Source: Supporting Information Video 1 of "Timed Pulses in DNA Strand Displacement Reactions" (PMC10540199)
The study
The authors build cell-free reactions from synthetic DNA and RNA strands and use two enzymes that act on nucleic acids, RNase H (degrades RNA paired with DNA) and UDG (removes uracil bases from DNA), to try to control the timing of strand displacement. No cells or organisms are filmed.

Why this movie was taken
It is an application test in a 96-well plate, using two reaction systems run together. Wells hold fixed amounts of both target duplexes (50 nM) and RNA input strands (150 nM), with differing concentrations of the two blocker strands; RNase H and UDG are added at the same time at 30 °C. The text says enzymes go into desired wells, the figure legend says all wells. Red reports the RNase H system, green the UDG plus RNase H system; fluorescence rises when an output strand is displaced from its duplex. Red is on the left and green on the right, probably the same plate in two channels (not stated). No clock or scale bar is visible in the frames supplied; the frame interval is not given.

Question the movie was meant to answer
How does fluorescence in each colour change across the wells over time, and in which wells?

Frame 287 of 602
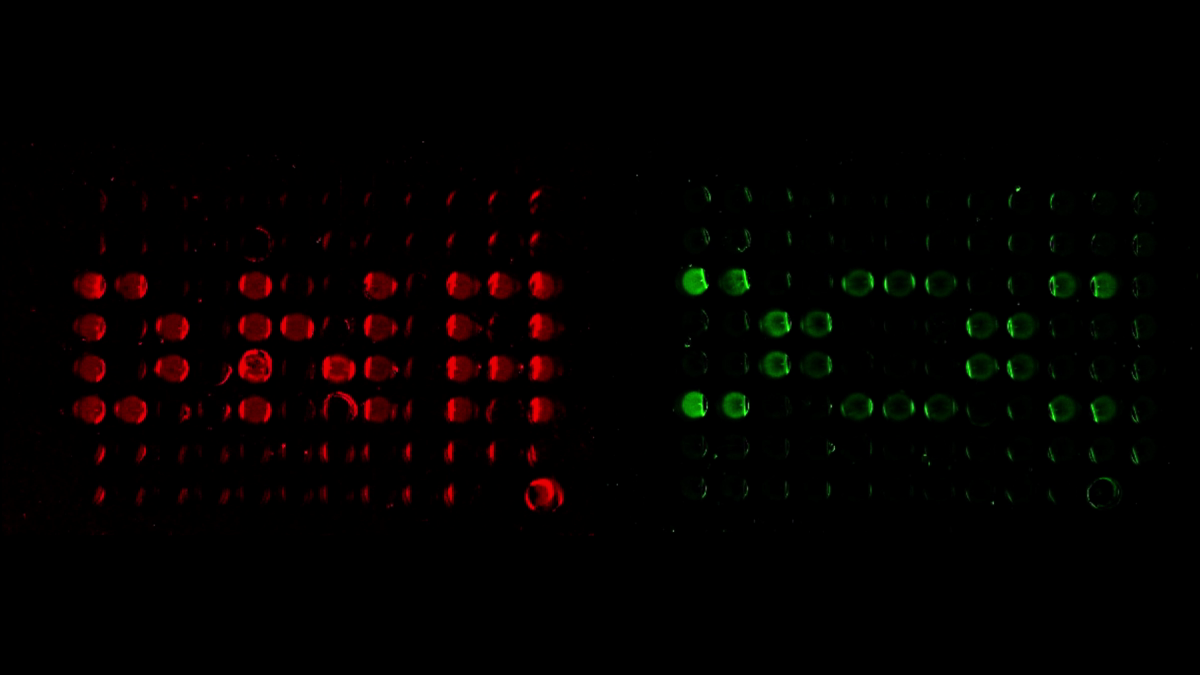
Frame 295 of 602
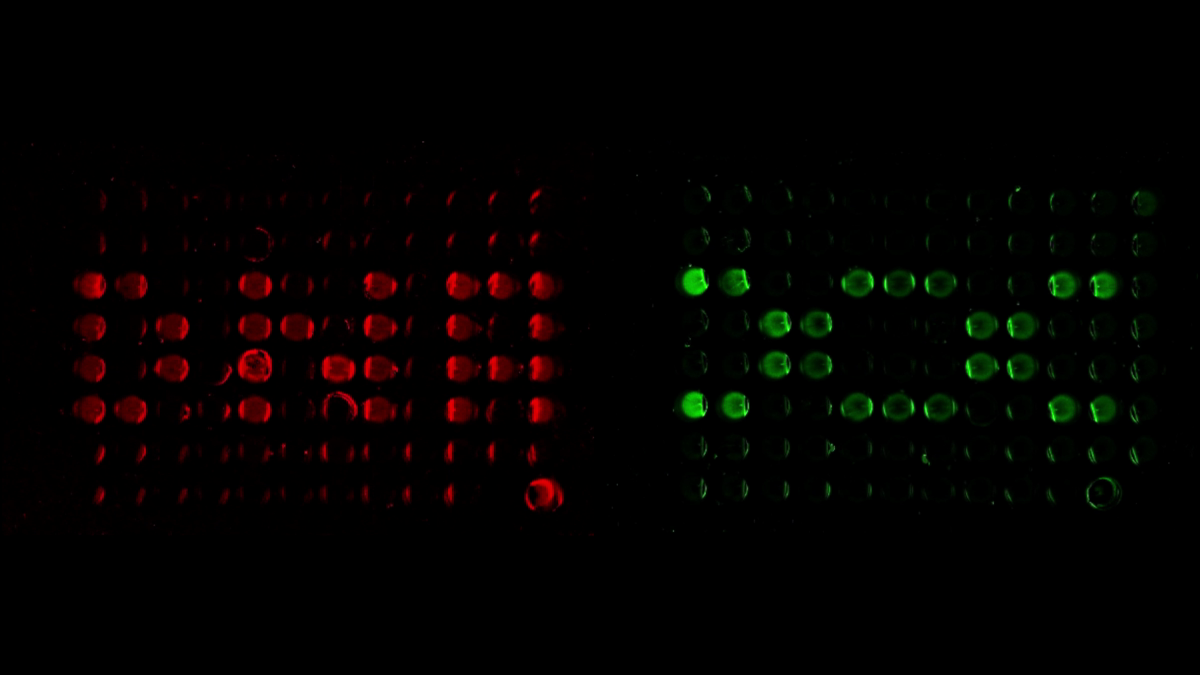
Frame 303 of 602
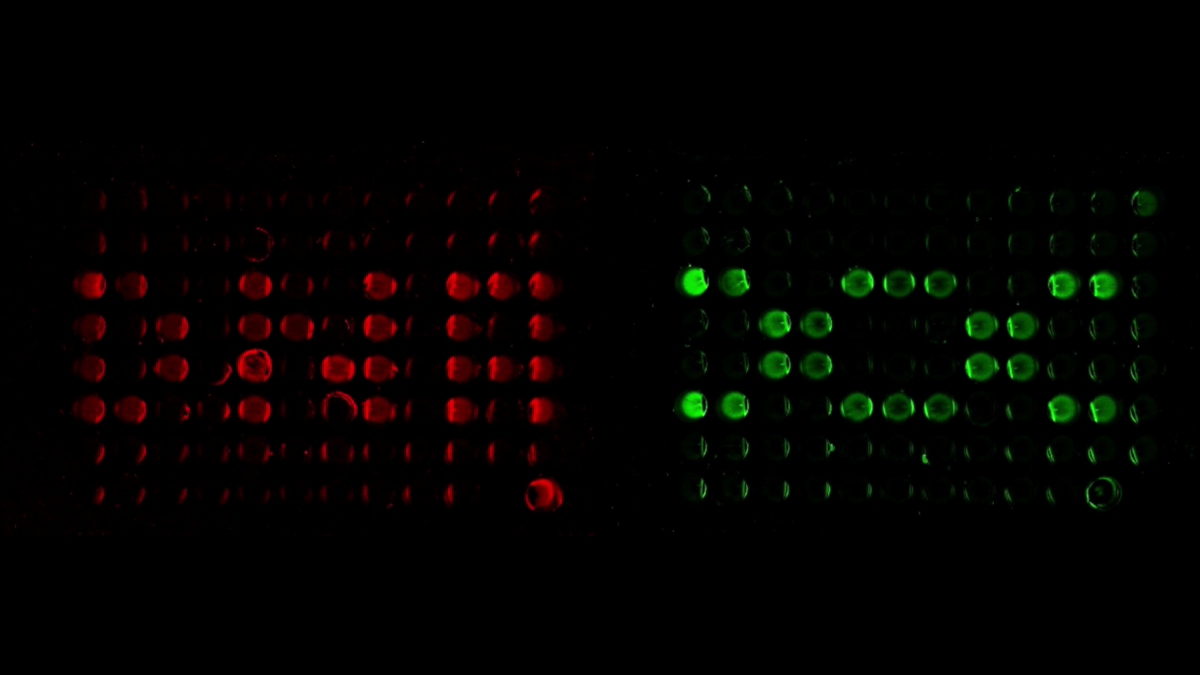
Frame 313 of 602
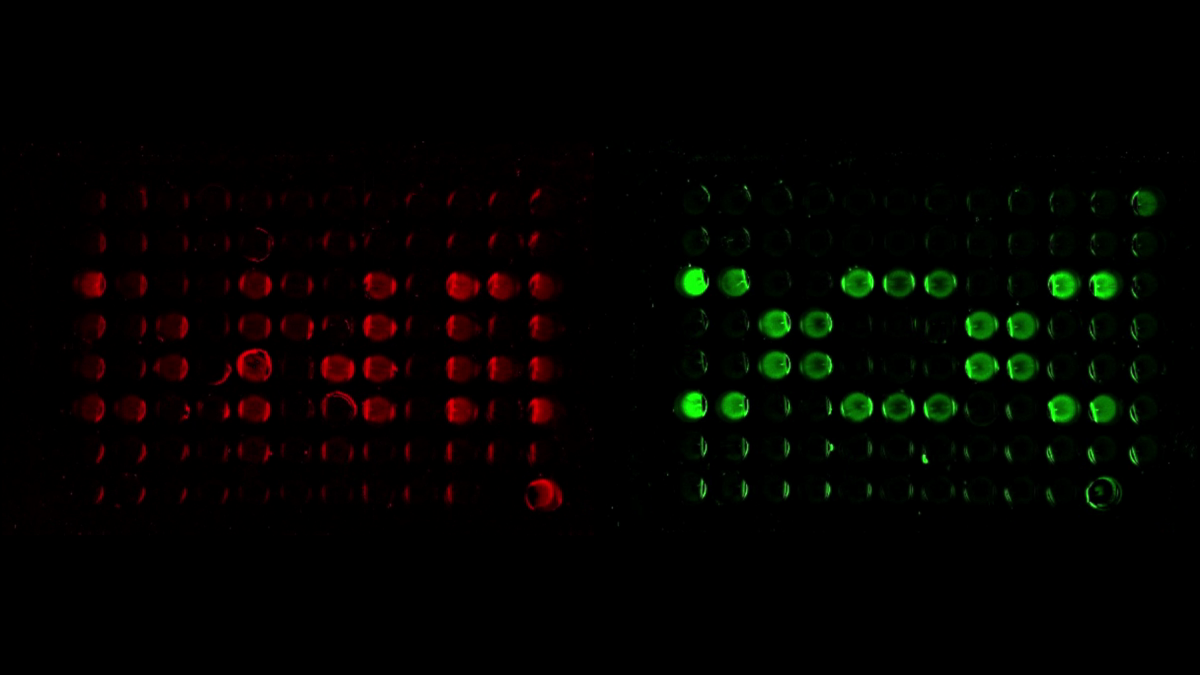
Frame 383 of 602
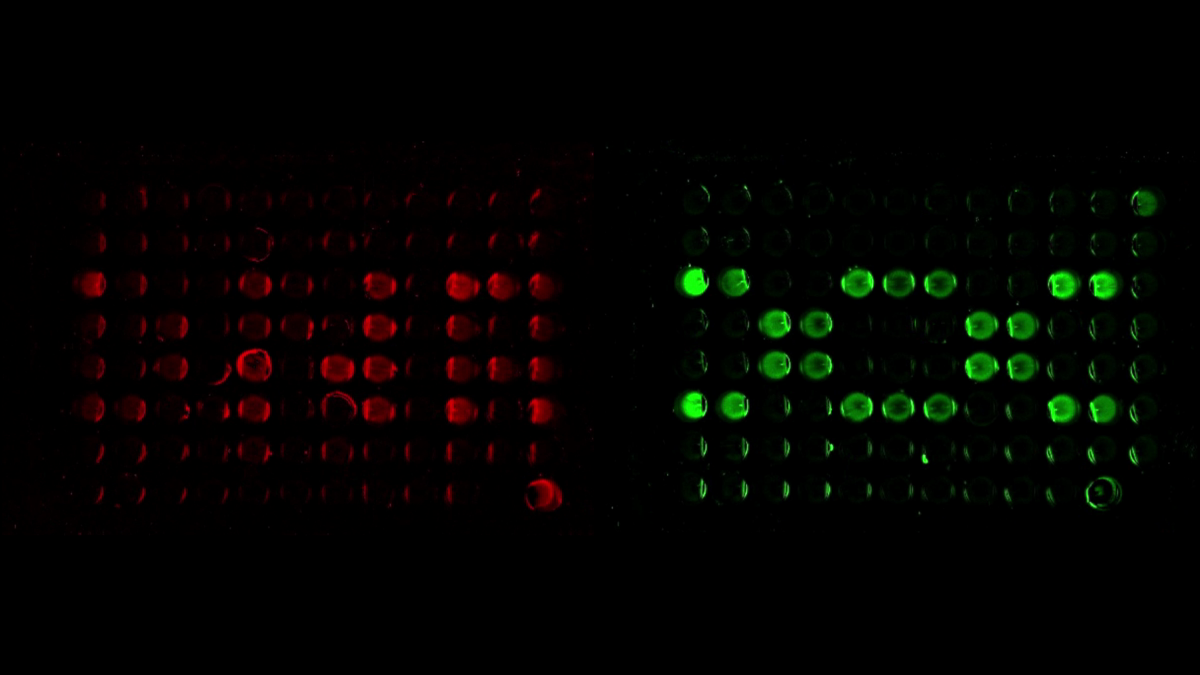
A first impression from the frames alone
RNase H signal seems to last longer where the UDG plus RNase H system is active in the same well, possible crosstalk through a shared RNase H pool. Seen: reset within a letter is uneven, and much of the unevenness follows the other system's pattern. In column one, rows four and five (no helix signal) fade before row three (helix). In column ten, rows three and six (helix) rise or persist while rows four and five (no helix) fall. In column eight the helix lies in rows four and five, and there the inner wells appear to outlast rows three and six, the reverse of column ten, which argues against a simple inner-row or outer-row effect. The fourth-row wells of columns five and six and most of column twelve lack helix signal and fade. Helix-only wells, such as columns four and nine in rows four and five, stay essentially unfilled in the RNase H channel, so spectral bleed-through is a poor explanation. Inference: RNA-DNA hybrids made by the second system may compete for RNase H and slow destruction of the first system's input. The larger dose of the other blocker in helix-silent wells could also alter RNase H action. Exceptions: column two, column three and the third-row well of column eleven have both signals but fade, and the fifth-row well of column seven persists without helix, although it has static background. It assumes both halves show the same wells.

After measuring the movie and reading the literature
One DNA signal lasts longer in doubly active wells
On one 96-well plate running two DNA reactions together, the red signal kept about twice as much of its 2-hour level at 4 hours in wells where the green reaction was also on, but well position and how the wells were prepared could explain this as well as competition for their shared enzyme.

The decisive tests of this idea cannot be run here: red with and without the second system at one blocker dose, in randomised wells, with RNase H titrated. Two indirect checks came out against it. What follows is an association on one plate.

Two DNA reactions share each well. In both, RNase H destroys an RNA input after it has displaced a fluorescent strand, so each colour rises and falls. The first reader saw red outlast its neighbours where green was also on, and proposed competition for RNase H.

Seen: the movie is six stills, 0.25 to 24 h, with crossfades. Red is equal in helix and non-helix wells at 2 h (0.98-fold). At 4 h helix wells keep 2.05 times more of it than column mates (p=0.0013), and the gap does not widen by 6 h. A helix well wins in 15 of 15 pairs from five columns, two glare wells excluded; in raw 4 h signal, 13 of 15. The plate-reader map resembles this by eye but looks like the same plate.

Not separated: in mixed columns other than column 8, helix wells are also the outer rows. Outer row wins 14 of 19 pairs as a fraction and 16 of 19 in raw signal. Column 12 has no helix, yet F12 keeps 1.11 and D12 0.35. Column 8, the one reversed column, follows helix in 4 of 4 fractional pairs but 2 of 4 raw. A joint fit leaves both a helix term (0.51±0.15) and a row term (0.41±0.13).

Untested cause: shared RNase H is feasible. The authors' constants plus an assumed 100 nM Km give 1.2 to 1.9-fold more red at 0.3-0.5 U/mL, but nothing at 1.0 U/mL. Brighter green does not mean longer red among 11 wells (rho 0.21, p=0.54). Green-only wells should be at least as bright through 6 h; they are about half as bright and fade similarly. Stronger signal in both colours points to how the wells were made up, though equal red at 2 h argues against a simple volume error. Blocker dose is wholly confounded with helix-off. Green does not leak into red.

The paper shows the data in Figs 6 and S14 without discussing the link, calls the systems fully orthogonal, and tests that without enzyme listed. Coupling through shared enzymes is known in principle; an RNase H example would be a new case. I give it about one chance in five.

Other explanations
1) Shared RNase H, about 25%. For: both systems use RNase H to destroy RNA input; the red difference is absent at 2 h and present at 4 h, as green rises; 15/15 fractional pairs; with the paper's rate constants plus an assumed Km of 100 nM, 1.2 to 1.9-fold more red at 4 h at 0.3-0.5 U/mL. Against: at 1.0 U/mL the same model gives 0.95-0.96, no effect (plate dose not stated); among 11 unsaturated helix-positive red wells brighter green does not mean longer red (rho 0.21, p=0.54; column-detrended rho -0.23, p=0.50); the model makes green-only wells as bright or brighter through 6 h, while measured ones are about half as bright, with similar 6 h/4 h (0.53 vs 0.57, p=0.29); column 12 is uneven without helix; authors find enzyme inhibition negligible in single-system fits, although k2E is lower at 0.75-1.5 uM RNA blocker in Fig S6b.
2) High uracil blocker or its waste in red-only wells changes RNase H or red rebinding, about 10%. Completely confounded with helix-off; untested. In Fig 3b-c even 4 uM blocker delays the peak only to about 140 min at 0.5 U/mL UDG, so how helix-off wells stayed dark through 6 h is unclear, and my model's off wells are a guess.
3) Green bleeding into red: under 2%. Green-only wells (n=9) read 1-11 in red at 4 h, doubly-off wells (n=11) 1-10.
4) Scaling, glare or crossfade alone: under 5%. Ordering within a picture survives glare exclusion and 24 h subtraction (15/15), and resembles Fig S14.

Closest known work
Nearest in principle, opened by passages: PMC8877793, a simulation in which independent repressilators are coupled only through saturated shared enzymes; it cites Rondelez 2012, competition for catalytic resources (not opened). Same: coupling through a common degrading enzyme. Left as new, if true: an experimental case with RNase H and two pulsed strand displacement systems called orthogonal. Nearest in system, opened by passages: PMC9634797, same group, RNase H, Fpg and UDG blocker timers in one pot; there each enzyme removes its own blocker, so two branches do not share RNase H. PMC10540199 (opened, source): data shown, link not discussed. PMC6463139 (search abstract only): retroactivity versus resource competition in gene circuits. Searches in checks found no RNase H competition report of this kind; they cover titles and abstracts of open papers only.

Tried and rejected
Bleed-through rejected. Fades as kinetics rejected: crossfades. Column 8 as a decisive reversal rejected: 4/4 as a fraction but 2/4 in raw 4 h signal. C10 and F10 as sole drivers rejected at 4 h, but they carry much of the 6 h effect. Graded dependence on green brightness looked for and not found; few wells, so weak. Heat-map pixels could not be extracted, so S14 was compared by eye. The competition model is a feasibility check with assumed Km, enzyme and blocker doses, not a fit.

